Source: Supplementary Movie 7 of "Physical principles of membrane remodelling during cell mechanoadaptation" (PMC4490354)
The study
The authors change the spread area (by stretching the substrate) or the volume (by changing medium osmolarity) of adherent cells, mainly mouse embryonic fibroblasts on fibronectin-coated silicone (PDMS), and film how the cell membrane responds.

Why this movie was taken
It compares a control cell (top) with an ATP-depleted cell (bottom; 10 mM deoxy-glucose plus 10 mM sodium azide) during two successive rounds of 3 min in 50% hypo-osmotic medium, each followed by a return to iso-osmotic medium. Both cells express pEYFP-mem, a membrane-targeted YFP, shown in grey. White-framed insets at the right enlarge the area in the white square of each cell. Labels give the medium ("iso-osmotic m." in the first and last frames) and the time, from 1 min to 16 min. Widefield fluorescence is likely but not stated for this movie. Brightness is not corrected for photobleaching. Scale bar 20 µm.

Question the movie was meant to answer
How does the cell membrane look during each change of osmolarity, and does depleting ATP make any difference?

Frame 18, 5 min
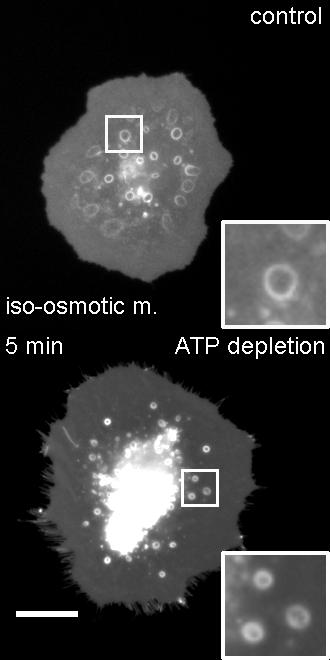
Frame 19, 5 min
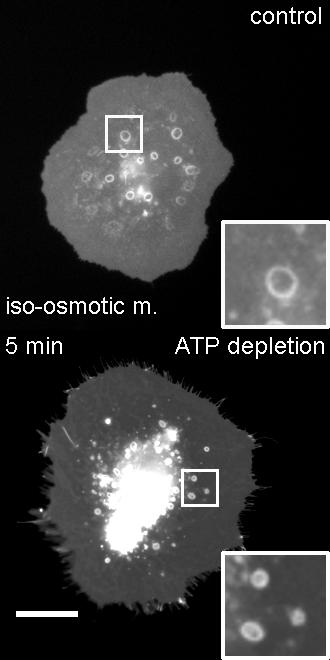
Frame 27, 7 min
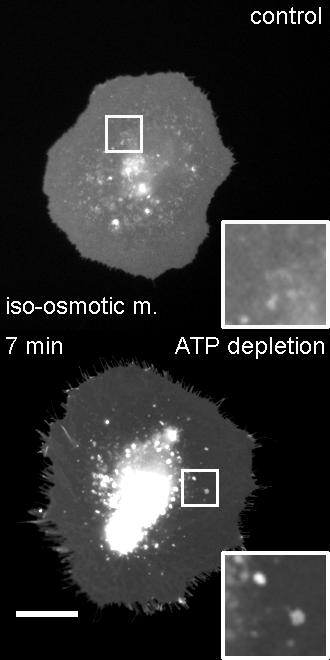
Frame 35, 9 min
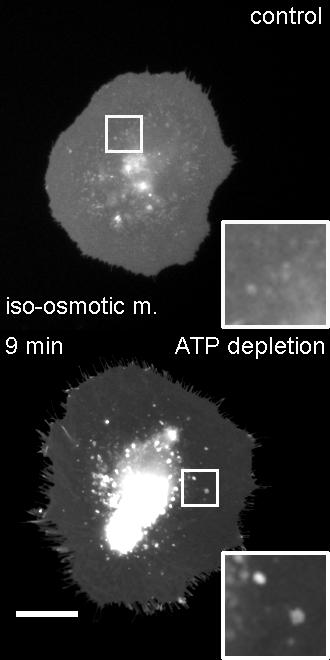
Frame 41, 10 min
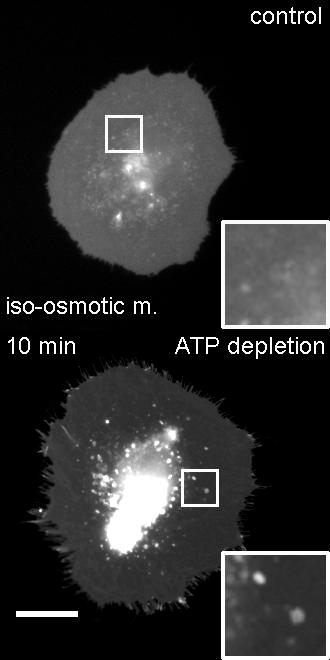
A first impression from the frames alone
A dilation site that had lost nearly all visible membrane still reopens. Frames: the lower inset ring at 5 min shrinks to a faint dot and is barely detectable from about 7 to 13 min, yet a hollow ring reappears at nearly the same relative position at 14 min. Its two neighbours kept bright remnants, so this site separates two explanations. Inference: if little membrane was stored there, the memory may lie in the cortex, an adhesion gap or substrate topography rather than in leftover bilayer. A dim, narrow invagination below detection remains possible.

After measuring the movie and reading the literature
Emptied membrane blister sites reopen in place
In two cells swollen and returned to normal medium twice, some water-filled dents on the underside came back at nearly the same place (9 of 12 matched sites in the normal cell, one measured site in the energy-starved cell) although no leftover membrane was visible there just before; what marks the place was not tested.

Missing tests first: there is no actin, adhesion or gap marker, no fixed substrate landmark, and only two cells. What marks a site is therefore untested.

After a swollen cell is returned to normal medium, expelled water is trapped beneath it and lifts the basal membrane into round pockets (VLDs). Normal cells clear them; the paper says ATP-depleted cells keep collapsed remnants, and argues that existing invaginations seed later VLDs. Can a site without a remnant reopen?

In the depleted cell, one measured site did. The lower inset pocket fell from contrast 1.45 in frame 20 to 0.27 in frame 28 and to noise from frame 29. Frames 43-53 averaged leave 0.005, against a null maximum of 0.032 and 0.295 for a dim spot nearby. A ring returns in frame 54, 0.2 µm from the registered old place and about 2 µm wide. The sudden loss between frames 28 and 29 is unexplained. Elsewhere 18 of 24 spots recur, nearly all with remnants, while 4 of the 6 that do not recur also had bright remnants. By eye, one further empty site reopened, one did not, and one VLD was new.

The control cell, unused by the first reader, supports this. Its outline moved (5,-9) px; at that shift 12 of 20 first rings match second rings within 4 px, against 0 unshifted and at most 6 for random patterns at their best shift. Nine of those 12 places were at ordinary background just before reopening. Against it: 8 of 20 did not recur, rings were hand-read and some faint, texture registration gave a smaller shift at which few match, and unmatched sites were not measured, so there is no reopening rate.

Seen: a visible remnant is not necessary in these two cells. Inferred: a local weakness of cortex or adhesion, consistent with VLDs lying in actin-poor areas and opening actin holes. Whether it pre-exists or is left by the first VLD cannot be separated, so "memory" is too strong. A fold below detection, and substrate marks if the control's shift was stage drift, stay open. Stretch reservoirs did not recur above chance at cleared sites.

Fig. 5e shows this cell and Fig. 5f shows control VLD signal falling near zero and returning, without discussion of re-use of cleared sites. That, with the seed idea, makes this a modest extension; the positional match without a visible seed is what is left. Older neuronal work, remembered but not retrieved, may hold it already.

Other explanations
1. Membrane seed below detection (about 25%). The paper argues invaginations seed VLDs (Fig. 7h,l). For: 16-17 of the 18 matched depleted spots kept a remnant. Against: 1 measured depleted site and 9 of 12 control sites are at background; and 4 of 6 unmatched depleted spots had bright remnants. A sub-resolution fold cannot be excluded, and the control's detection limit is poorer than the inset's.
2. Substrate topography or uneven coating (about 10%). Against: control sites moved with the outline by about 10 px (3.4 µm), 0 of 20 matching unshifted. But stage drift would move the substrate too, and in the depleted cell the registered and unregistered offsets (0.2 and 0.3 µm) do not decide. Not excluded.
3. Chance re-use of a small preferred zone (about 5%). Against: 12-13 of 20 where random patterns at best shift reach at most 6; 4.3% chance per site in the depleted cell.
4. Artefact of registration, focus, scaling or codec (about 5%). For: texture registration disagrees with the outline in the control, and the lower site drops abruptly from 0.27 to 0.025 between frames 28 and 29, which may be pinch-off, flattening or compression. Against: brightness jumps are removed by local normalisation and the neighbouring dot stays visible.

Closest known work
PMC4490354 (source, opened) is nearest: same cells; re-use of sites by visible invaginations as seeds, VLDs in actin-poor places, and Fig. 5f implying recurrence in control cells. Left as new: the positional match, and that a visible remnant is not needed (1 measured depleted site; 9 of 12 matched control sites).
PMC10656516 (opened, passages only): adhered vesicles under osmotic stress form hydraulic blisters in the adhesion cleft. Same physics; the passages read treat a pristine adhesion patch, not a second round at the same sites.
PMC10569792 (not opened; opening): stretch release makes evaginations sensed by I-BAR proteins with actin recruitment; not a repeated-shock test.
PMC5532237 (not opened; opening): bleb sites predicted from cell geometry; analogous site selection.
Lead from memory, untested: 1990s neuronal VLD work may already note re-formation at the same sites over osmotic cycles; my searches did not return it.

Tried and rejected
- First ring fit and one dot tracker failed (fit hit its bounds; tracker locked onto the right-hand ring in frame 18); those time courses were discarded and redone.
- Control at zero shift: 0 of 20 matches, read at first as no recurrence until the outline shift was measured.
- Chained texture registration of the control gave about (1.4,-2.5) px, against (5,-9) for the outline. I used the outline because the ring pattern alone also peaks there, (4,-9) to (6,-10), but the disagreement is unresolved.
- Movie 6 reservoirs: 23% recurrence against 7% overall in the depleted cell, but not above null at cleared sites; the control's 21% at its best shift against null max 15% is weak.
- Automatic tracking of site D picked other objects; D, B and E rest on viewing.
- Not run: contrast at the unmatched control sites, so no reopening rate for empty control sites can be given.

